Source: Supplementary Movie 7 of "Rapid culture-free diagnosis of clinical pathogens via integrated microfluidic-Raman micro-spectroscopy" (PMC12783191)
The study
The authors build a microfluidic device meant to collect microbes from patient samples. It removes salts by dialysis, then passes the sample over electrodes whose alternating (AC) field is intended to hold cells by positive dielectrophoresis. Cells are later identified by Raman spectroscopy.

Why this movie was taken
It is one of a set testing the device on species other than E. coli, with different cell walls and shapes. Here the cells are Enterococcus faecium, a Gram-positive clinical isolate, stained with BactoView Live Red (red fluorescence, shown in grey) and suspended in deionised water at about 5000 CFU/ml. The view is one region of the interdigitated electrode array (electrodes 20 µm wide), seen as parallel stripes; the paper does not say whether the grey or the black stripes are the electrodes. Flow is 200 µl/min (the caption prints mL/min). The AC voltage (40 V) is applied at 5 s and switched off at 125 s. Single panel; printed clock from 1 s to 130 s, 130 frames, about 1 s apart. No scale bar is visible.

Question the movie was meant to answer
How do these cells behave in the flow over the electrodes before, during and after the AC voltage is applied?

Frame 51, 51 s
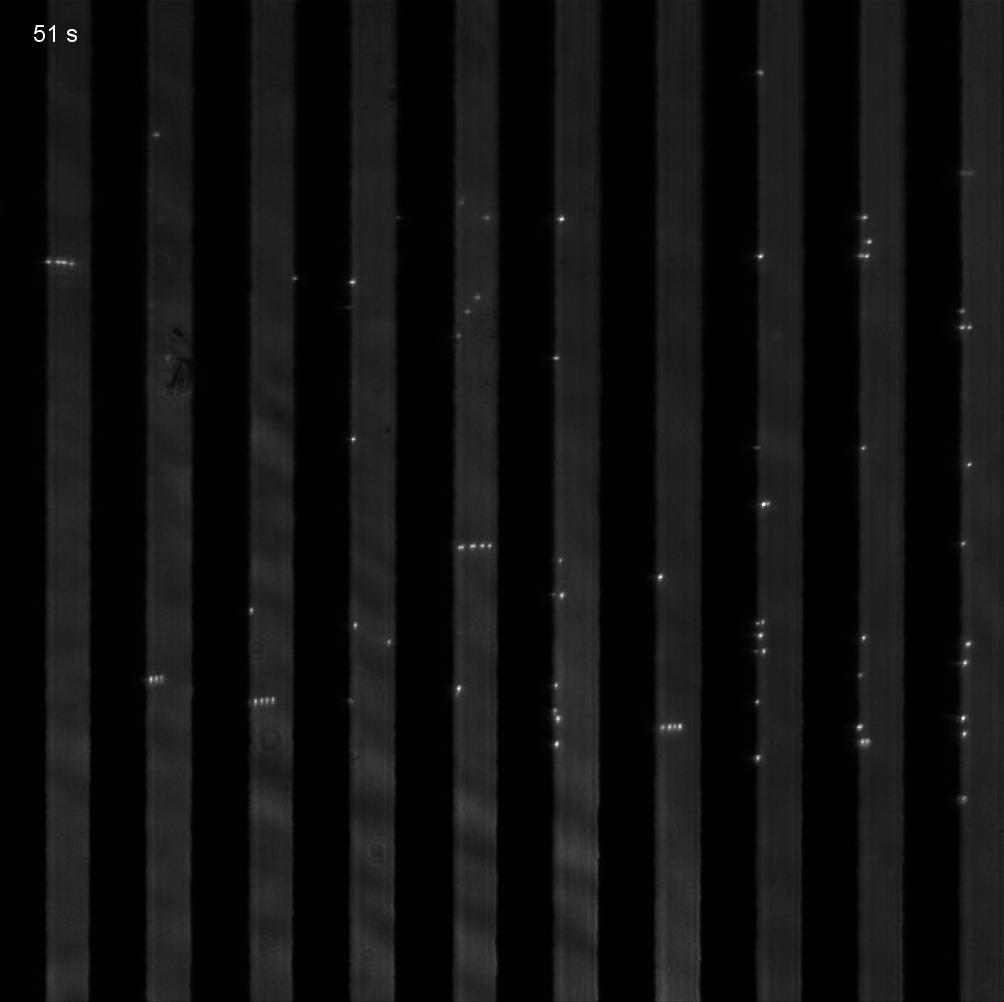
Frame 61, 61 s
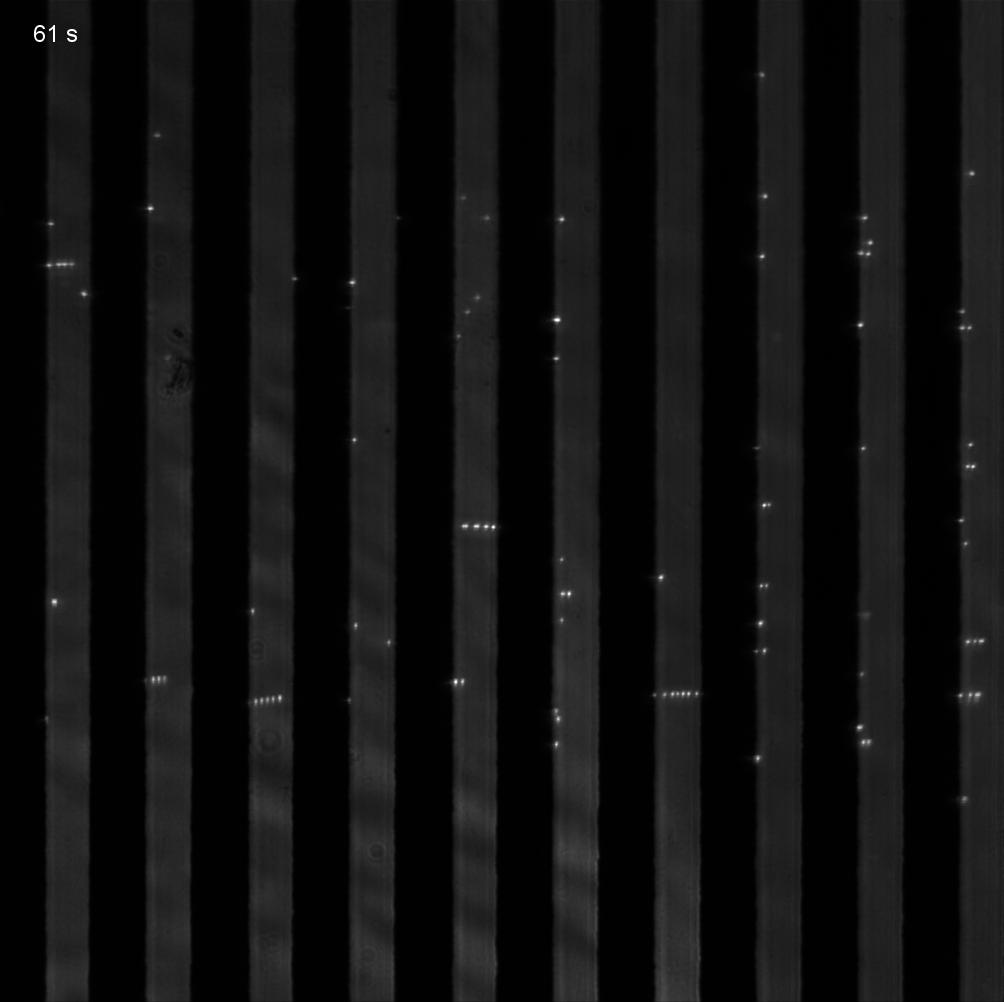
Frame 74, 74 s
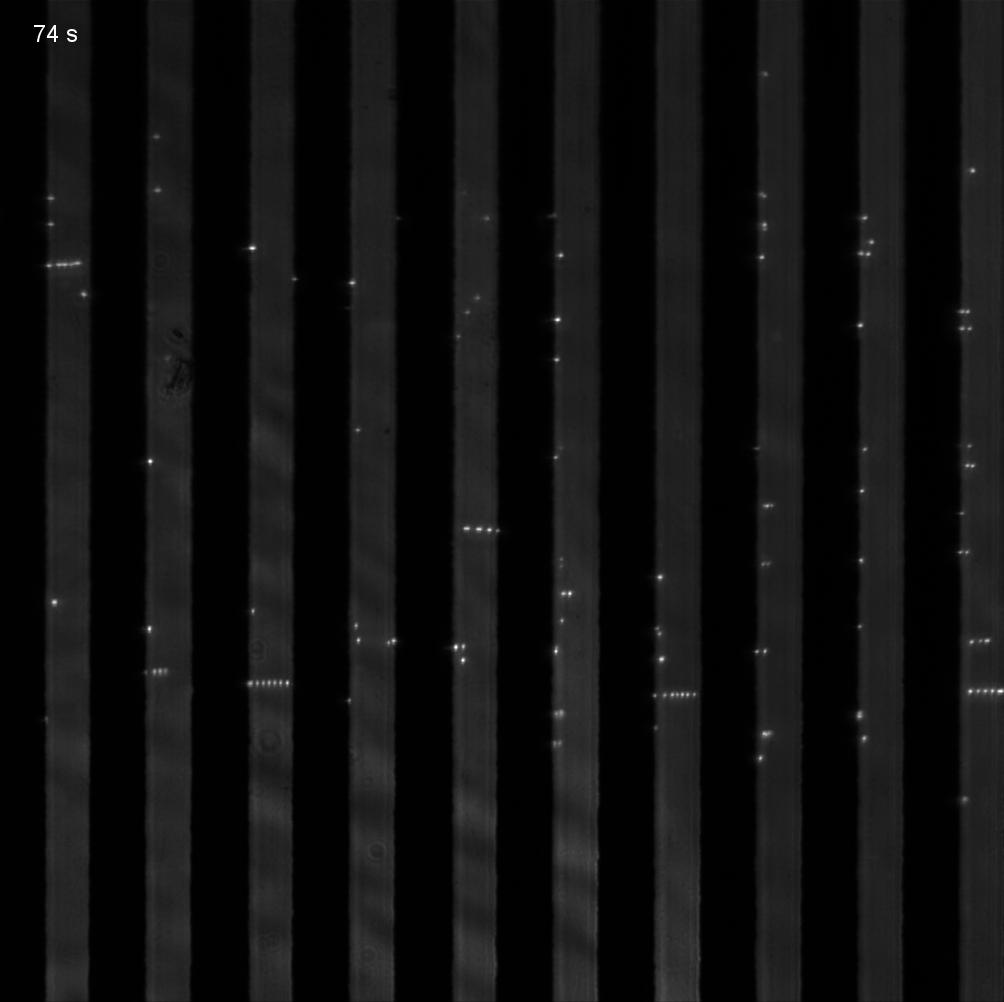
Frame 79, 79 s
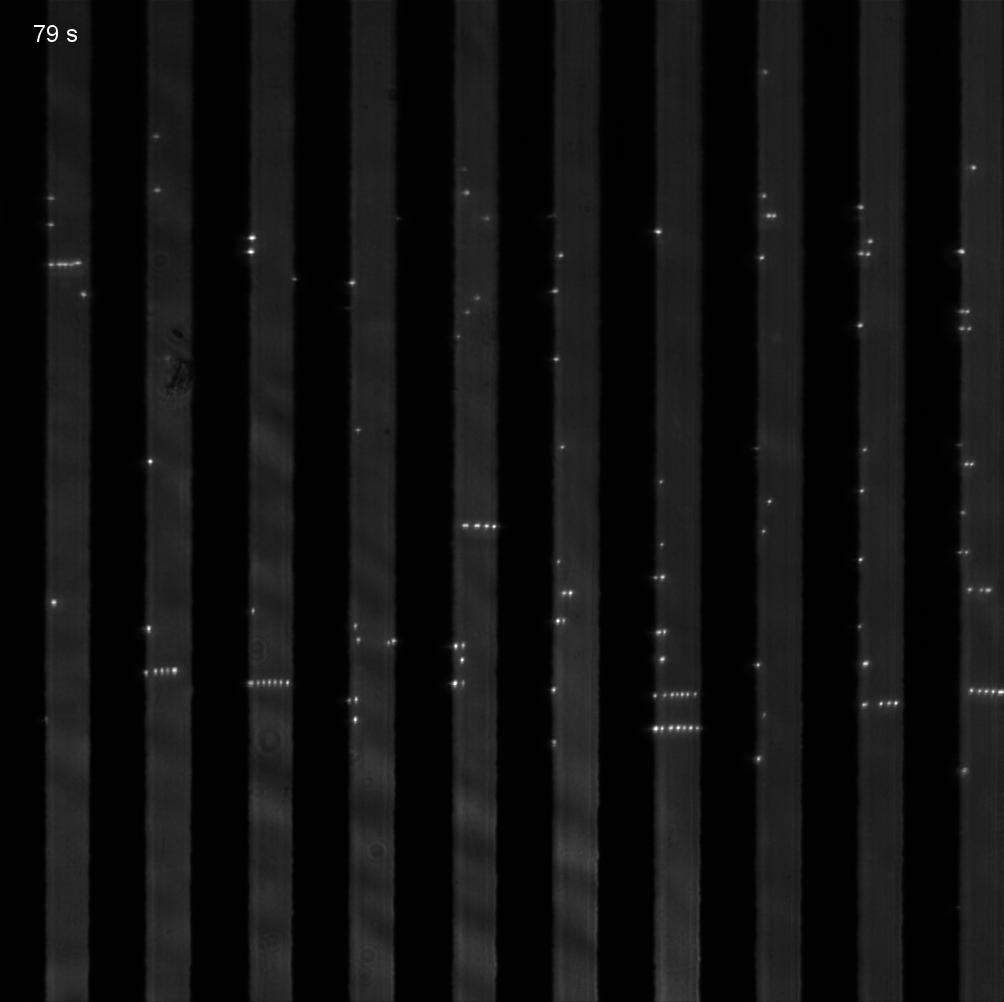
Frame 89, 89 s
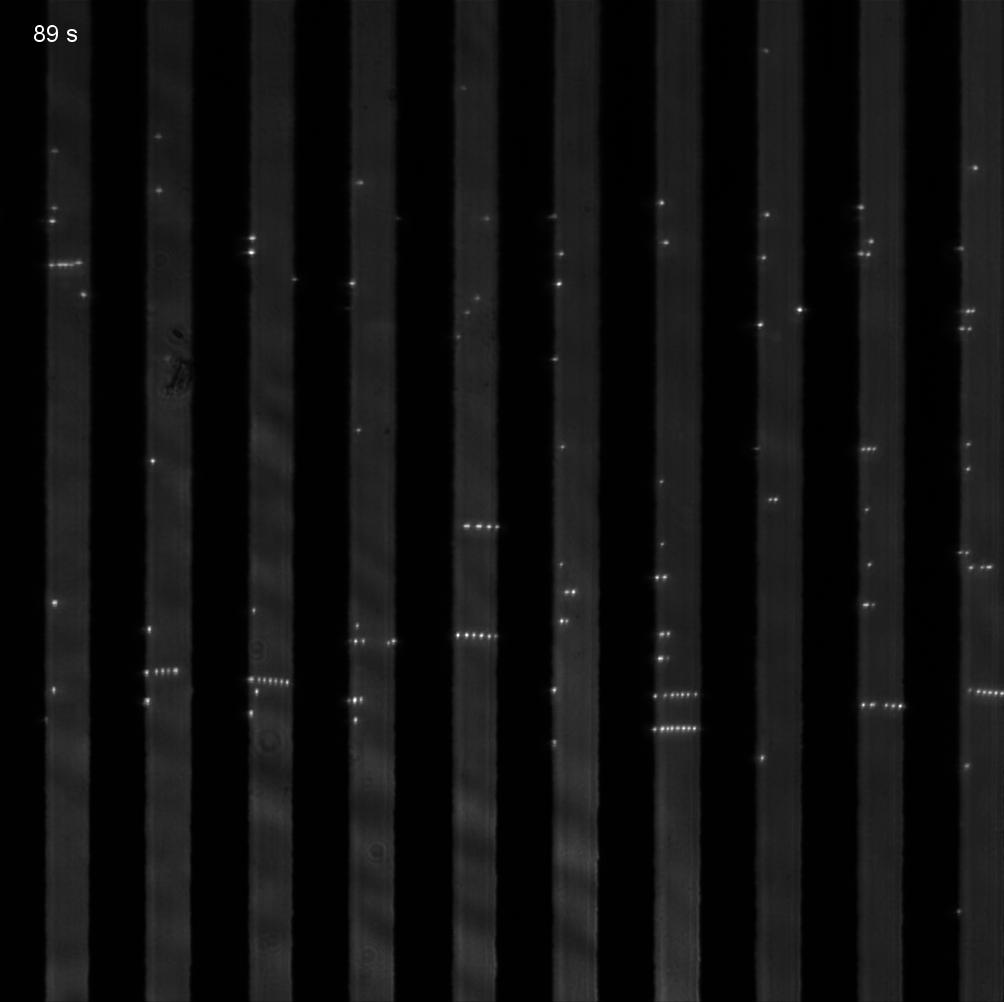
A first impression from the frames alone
The eighth stripe loses its captured cells in mid-experiment while its neighbours build long chains. Seen: the eighth stripe is among the most populated up to about 63 s, with many separate points along its capture edge. Between about 71 and 82 s most of them disappear. It stays sparse to 125 s and never forms a long row, although the seventh and ninth stripes carry spanning rows at nearly the same level. Over the same seconds (75-79 s) the seventh stripe builds a second row of about seven. Notes record repeated unexplained losses from the eighth stripe (58-59, 87, 99-101, 109-110 and 116-117 s). Inference: this gap may hold cells more weakly (local field, electrode fouling or a poor contact), or it may pass cells on to the seventh stripe. In either case retention would differ from gap to gap, which a whole-device capture figure would hide.

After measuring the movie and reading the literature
One gap loses its cells as neighbours fill
One gap in an electrode array lost 5 of its 10 held clumps of bacteria, and about two fifths of its signal, while every other gap gained signal; clumps came off other gaps in the same seconds too (24 of 68 over the whole view), so a fault in that one gap is neither shown nor ruled out.

What cannot be settled comes first: no other movie can be matched to these electrodes, and impedance cannot be measured, so a fault in gap 8 is neither shown nor excluded.

The event is real. Stripe 8 goes from 13 detected points at 73 s to 9 at 82 s while the whole view goes from 131 to 164. Its signal falls 42% as the other nine stripes all gain. It never carries a row longer than three, whereas stripes 7 and 9 reach nine and eight. Crops and a kymograph show it directly. The first reader overstated two points: stripe 8 was not unusually full at 63 s, and some later losses are cells sliding along the edge and merging.

Is stripe 8 special? Counting rows, it lost 5 of 10 in 71-85 s; stripe 6 also lost 5 of 10, and the view 24 of 68 (p=0.31). Over the movie it lost 24 rows against 17.5 expected from each frame's total losses (p=0.061 before allowing for ten stripes). Several measurements lean the other way. The lost rows carried 67% of its brightness (p=0.025, uncorrected); its 12-second fall is the largest in the movie; its raw spot-loss rate is the highest. Stripes do differ overall (p=0.0015), but mainly because of stripe 5; without it p=0.07.

Losses on different stripes coincide far more than after time shifts (306 against 119). This holds in Movies 5 and 7, not in 6 or 8. Puffs of cells or pulses of the peristaltic pumps could cause it; that is untested, and no regular period was found. Single cells leave more often than long rows, which may expose a stripe without long rows.

Hand-over to stripe 7 is not shown: 4 of 24 losses match a gain there, 5 of 24 match one on stripe 9, and the pooled excess in this movie is on the right, which is probably upstream. Stripe 8's loss could supply at most a third of stripe 7's gain. Movie 5 does show an excess on the left (47 against 29 expected).

Falls of at least 40% in one stripe occur in 4 of 6 other movies opened, often from few cells. Supplementary Fig. S4b shows this stripe thinning without comment, while the text says that all cells were captured and accumulated. The broad idea that loss can differ between gaps has support in 3 of 4 movies tested; stripe 8 as a weak gap or as a feeder of stripe 7 does not.

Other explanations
(1) Gap 8 holds more weakly: about 25%. For: the four 'against' measurements above. Against: 5/10 rows is the same as stripe 6; p=0.31 in the window and 0.061 overall; it keeps catching (30 of 210 row arrivals). Inference: a badly connected finger should weaken both gaps beside it, yet 7 and 9 hold well; local fouling is not excluded.
(2) Gap 8 feeds stripe 7: a few cells possible, main cause of stripe 7's gain under 10%. For: Fig. S5b puts the inlet array on the right, so 7 is probably downstream (orientation of the movie inferred); losses at y 723-737 at 77-79 s lie near the row growing at y 728. Against: only 4/24 stripe-8 losses meet a gain at that level on stripe 7 within 1 s, 5/24 on stripe 9; pooled 12/126 left (null 8.4, p=0.09) and 14/126 right (null 8.2, p=0.017), the wrong direction; 11.6k units lost cannot supply more than a third of 34.4k gained.
(3) Tracking, slide or merge artefact: inflates spot losses and perhaps the stripe-5 count; cannot explain the net signal fall. About 10% for slides, merges and small-number effects explaining any apparent excess on stripe 8.
(4) Illumination drift: present at lower left early, not in stripe 8 at 71-83 s.

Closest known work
PMC12783191 (source, opened): same movie and Fig. S4b; reports steady accumulation; per-stripe losses not reported in the passages read.
PMC7911595 (opened, passages): nearest independent paper. Bacteria line up at electrode edges under dielectrophoresis and flow, with trapping saturating above 80%. Same kind of edge capture; per-gap loss not in the passages read.
PMC13604522 (opened, passages): simulated S. aureus capture at interdigitated edges; same geometry; loss between gaps not in the passages read.
PMC10809225 (opened; searched words such as detach, escape, downstream gave no match).
PMC6187656 (abstract only): pearl chains under dielectrophoresis.
Loss of held cells when drag beats trapping is general knowledge, and the fall of efficiency with flow in Fig. 3d fits it. Six searches found no paper on per-gap loss in their openings. Left as new: only counts of losses per gap and their timing in these movies.

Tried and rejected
Fixed-background detection counted drifting illumination as spots; replaced by vertical high-pass filtering. Spot-level losses exaggerate the contrast; rows with 20-px slides allowed were used instead. Regular pump period by autocorrelation: no clear peak in four movies. Spot-level transfer against shuffled heights: overall no excess to the left neighbour (23 seen, 21.5 expected at 12 px). My first verdict that stripes do not differ was too strong: the frame-matched test found that they do, though not clearly stripe 8. One run gave no output and was redone.

